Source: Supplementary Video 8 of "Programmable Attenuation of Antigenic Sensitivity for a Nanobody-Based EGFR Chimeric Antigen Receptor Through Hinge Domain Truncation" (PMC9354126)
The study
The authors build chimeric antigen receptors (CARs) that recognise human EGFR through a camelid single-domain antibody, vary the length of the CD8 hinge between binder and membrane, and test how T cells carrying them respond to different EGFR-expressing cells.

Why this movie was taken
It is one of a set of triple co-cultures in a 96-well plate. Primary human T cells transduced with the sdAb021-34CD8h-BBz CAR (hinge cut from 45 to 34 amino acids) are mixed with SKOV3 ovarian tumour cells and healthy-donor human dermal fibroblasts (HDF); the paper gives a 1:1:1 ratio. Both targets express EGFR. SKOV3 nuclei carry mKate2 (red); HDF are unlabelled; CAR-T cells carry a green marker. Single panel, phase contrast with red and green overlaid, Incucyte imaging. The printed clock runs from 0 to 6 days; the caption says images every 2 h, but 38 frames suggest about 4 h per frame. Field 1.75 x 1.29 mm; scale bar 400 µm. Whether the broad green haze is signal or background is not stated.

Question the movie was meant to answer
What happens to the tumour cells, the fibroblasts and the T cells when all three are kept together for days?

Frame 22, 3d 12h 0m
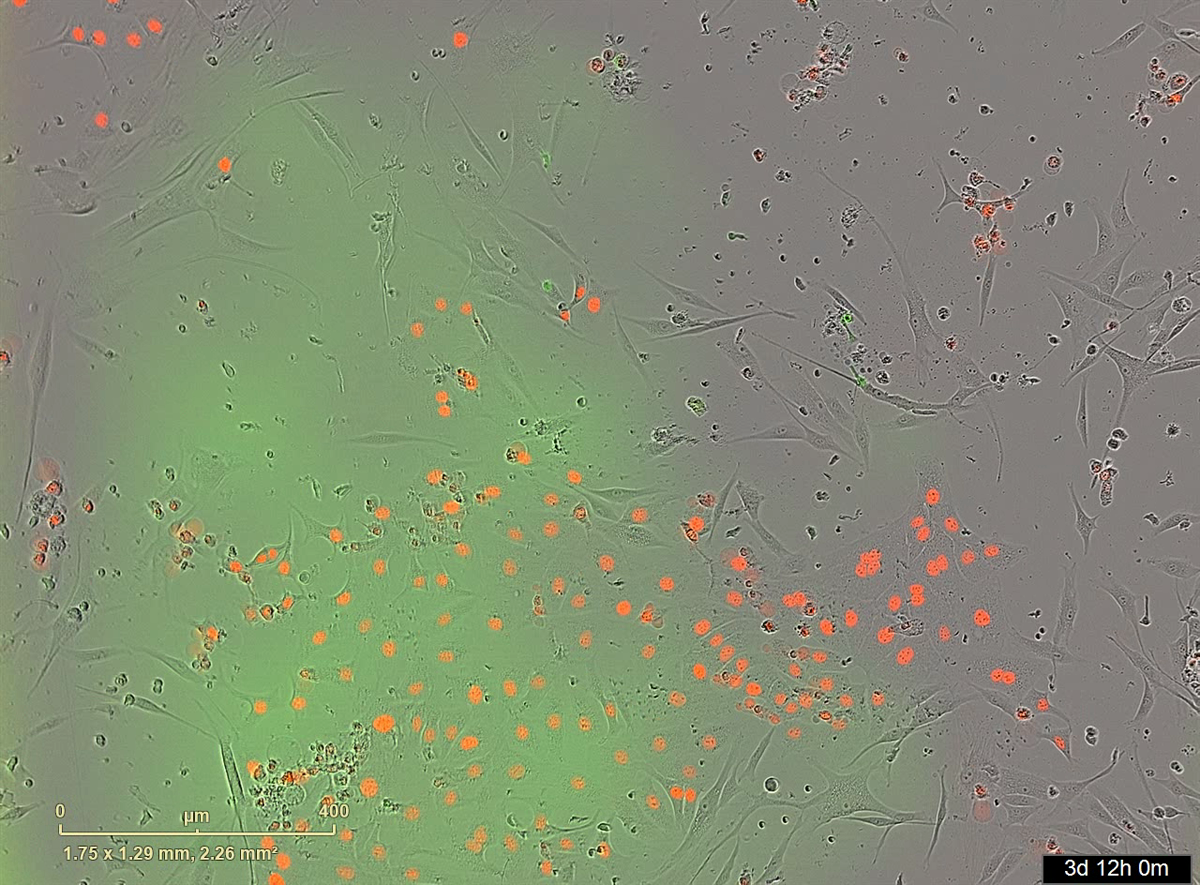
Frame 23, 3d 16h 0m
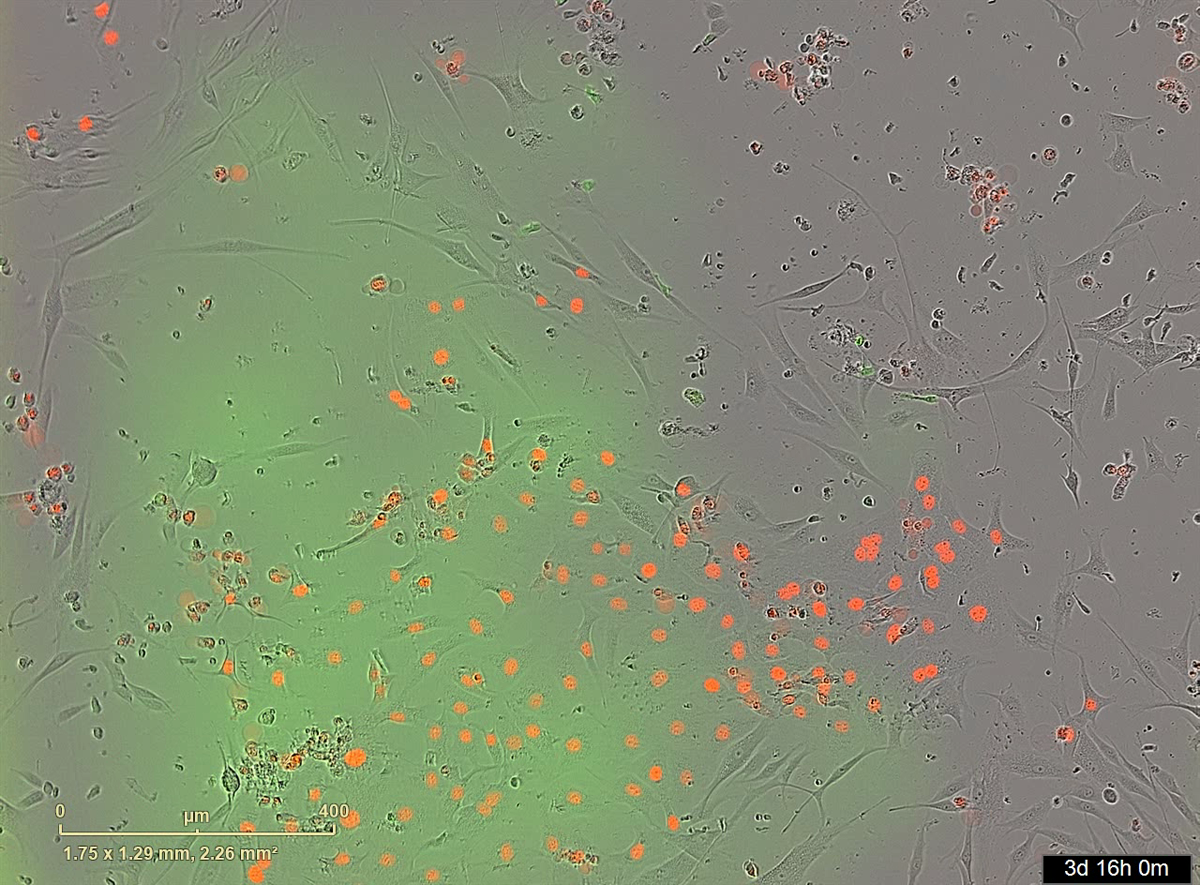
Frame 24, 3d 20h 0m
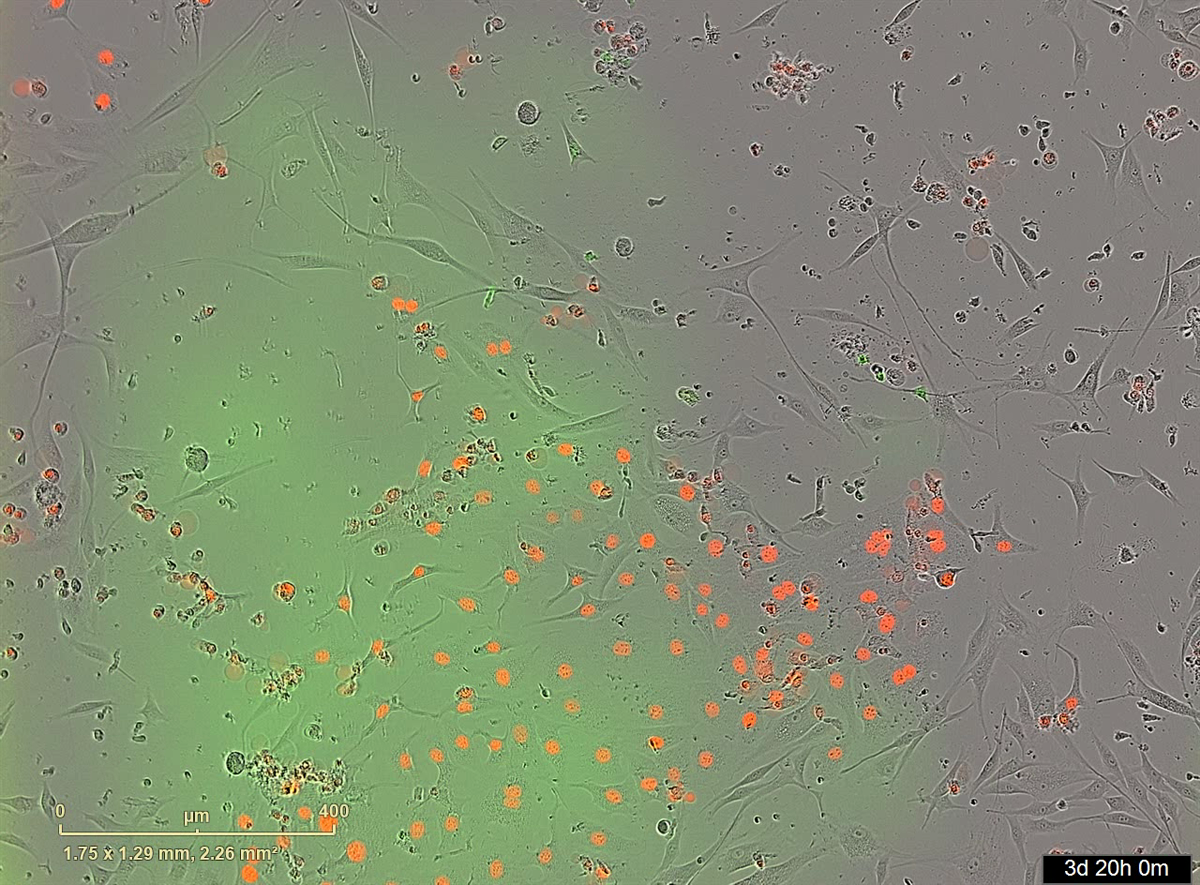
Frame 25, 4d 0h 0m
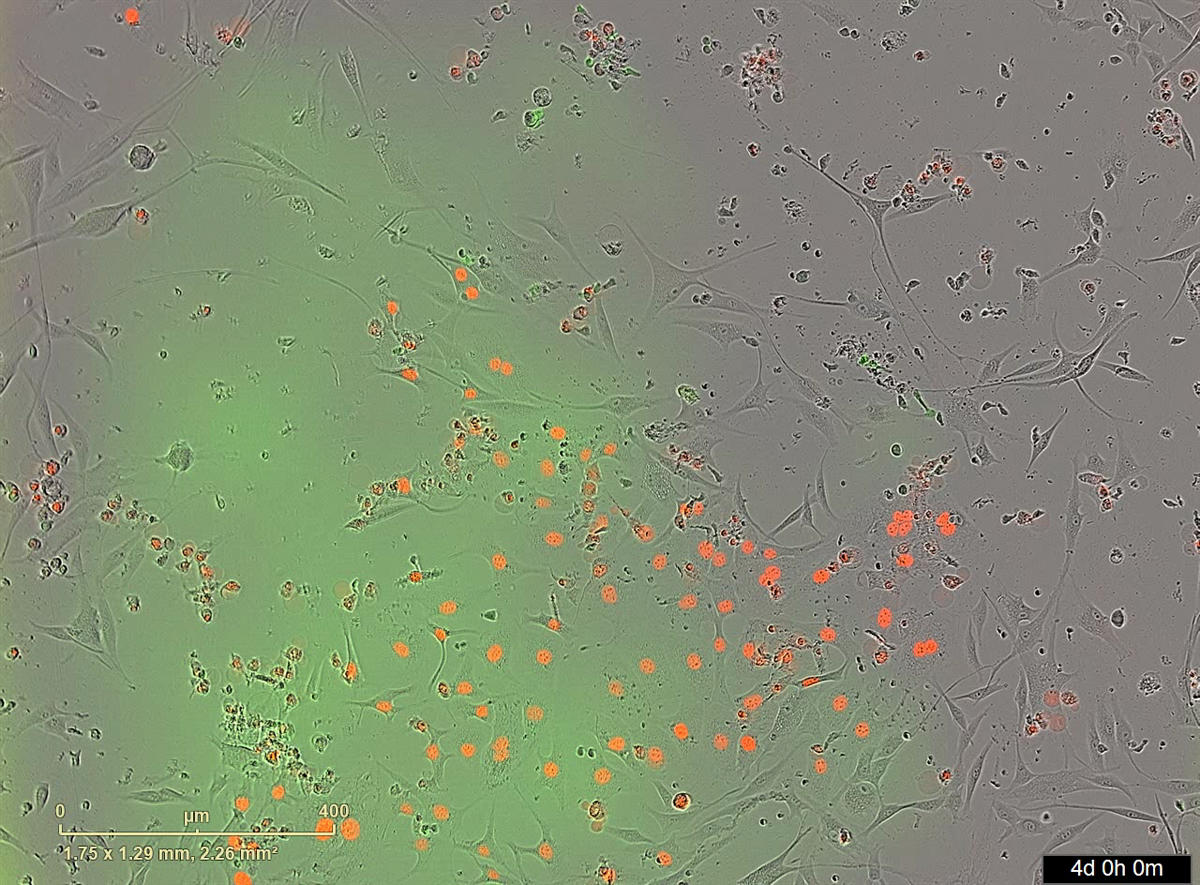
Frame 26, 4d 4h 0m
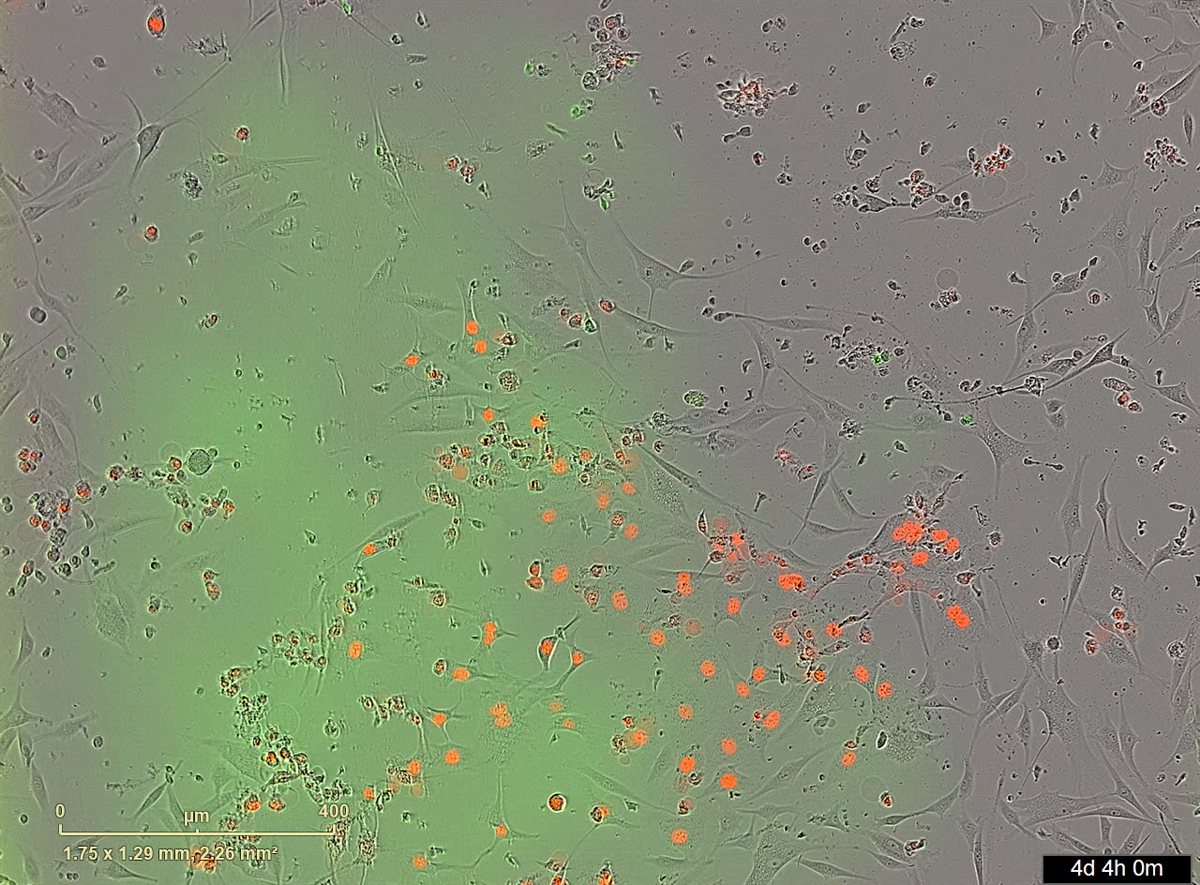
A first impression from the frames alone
Packed tumour islands hold for three days, then collapse within about 32 h. Seen: both islands grow until about 3d 8h. Many condensed, mKate2-leaking bodies then appear inside the packed cells within one 4 h step (frame 22), and few or no intact nuclei remain by 4d 20h. The notes count T-cell-like bodies rising from about 95 (3d 16h) to about 260 (4d 20h), so killer number alone may not explain how sharp the change is. Inference: a threshold in T-cell number, additive sublethal hits, or accumulating IFN-gamma/TNF could each make death look switch-like.

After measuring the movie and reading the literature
Tumour islands grow, then collapse under CAR-T attack
Tumour-cell islands grow for about 84 hours and then lose most of their cells over roughly 30 hours while T-like bodies around them multiply, a rise and fall that the source paper already plots; whether a switch, cooperation or simple growth in killer numbers sets the speed cannot be told from these movies.

What cannot be settled comes first. No T cell here can be followed to a target, cytokines were not measured, and the T-like count includes debris. The proposed causes of a switch are therefore untested, and my own first explanation, late T-cell entry into packed islands, did not hold up.

The fall itself is real. Intact SKOV3 nuclei rise from 65 to 163 at 3d 8h and drop to 14 by 4d 20h. In the box around both islands 90% to 10% takes about 31 h. Focus holds and no splice lies in the window. Rise then fall occurs in 3 of 3 CAR triple co-cultures and 0 of 1 mock, where the tumour reaches 699 nuclei. The burst at frame 22 is local: about ten condensed bodies in one patch, with field-wide nuclei going only from 163 to 154. Collapse builds over about eight frames. Nor does everything hold for three days, since cells outside the islands are dying by day 1.5-3.

The simplest reading is that an expanding killer population overtakes tumour growth. T-like bodies rise from 65 to 187 by the peak and 532 by frame 30, starting before the collapse; the paper's green-area curves also rise as tumour counts fall. But the proxy also rises in mock, 94 to 254, and its growth is not ordered by hinge length. The onset of decline is no later for the 22-residue hinge than for 34.

Is the killing cooperative? In this movie whole-field T number prefers a power above 1 in 12 of 12 variants, which speaks for the reader's suspicion. In Video 7 the preferred power is 1 or 3 depending only on baseline subtraction. The data cannot choose among cooperation, accumulated hits and elapsed time.

Late entry failed three checks. Without red-adjacent bodies, island counts are 15.1 before and 15.3 just after the peak. Mock islands also show low T-like density. Islands outlast outside cells in 1 of 3 CAR movies.

The source paper plots this rise and fall for the same condition (Figure 6B), and for SKOV3 alone in Figure 5 and Supplementary Figure 7. Killing of tumour islands by accumulating CAR-T cells (PMC6891905), predator-prey models (PMC7014796) and additive hits (PMC8410835) are in print.

Verdict: a true observation, already plotted; its proposed switch is neither shown nor excluded, and nothing new is established.

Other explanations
A. Additive sublethal hits or other cooperation. For: power above 1 in 12 of 12 whole-field variants here; published elsewhere (PMC8410835). Against: not consistent in Videos 7 and 9; with baseline-subtracted T counts in the first analysis Video 9 preferred 0.7-1 and Video 7 did not separate 1 from 1.5. T number, time and cumulated hits rise together. About 0.35 as a contributor.
B. Accumulating IFN-gamma/TNF. For: T-like bodies within 60 px did not predict which nuclei were lost (coefficient -0.07), but that test failed its control, since the tracker loses 7-40% of nuclei per step in mock. Against: cells outside die days before islands in the same medium. Needs blockade or medium transfer, not available. About 0.15.
C. Sharp T-number threshold. Against: loss builds over 8 frames; T-like counts at peak differ (187, 119, 151); mock reaches 254 without collapse, though those T cells carry no CAR. For: power 3 is not worst in all variants without baseline subtraction. About 0.1.
D. Packing or late entry delays killing. For: packed nuclei less lost at frames 16-20 (21% against 50%; mock 17% against 16%). Against: islands outlast outside cells in 1 of 3 movies; debris control does not show entry; low density also in mock. About 0.25.
E. Nutrient loss, crowding or imaging artefact. Against: mock grows to 699 nuclei; focus holds. Under 0.05.

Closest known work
PMC6891905 (opened), nearest: CAR-T cells migrate to micropatterned tumour islands, cluster and kill; rates depend on E:T and donor. Same: islands lost as T cells accumulate. Differs: myeloma, 18 h, no days-long growth.
PMC7014796 (opened): predator-prey model, mass-action killing plus CAR-T proliferation; glioma, no spatial data.
PMC8410835 (opened): additive sublethal hits at high CTL density, with damage reporters.
PMC9166723 (opened): cooperative killing and recruitment on spheroids.
PMC5375173 (opened): sigmoid dependence on CTL density need not mean cooperation.
PMC6707257 (not opened): higher per-capita killing at low CTL density.
Left as new: nothing established; only a description of 4 h timing in one field.

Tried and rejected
Late entry as trigger: failed the debris control and did not repeat. Proportional law with island T density as evidence against cooperation: withdrawn; in 12 island-input variants here the best power was 0.7 or 1 in 4 and 1.5 or more in 8. Per-nucleus hazard: tracker loss in mock 7-40%. Log-log slopes 0.67, 1.27, 0.81: no common law. An earlier statement that mock T-like bodies do not rise was wrong (94 to 254). Green channel not used: same haze in mock. Part of the Video 9 variants in a check was cut off by the output limit and is not used. Focus, splice and duplicate frames: rejected.

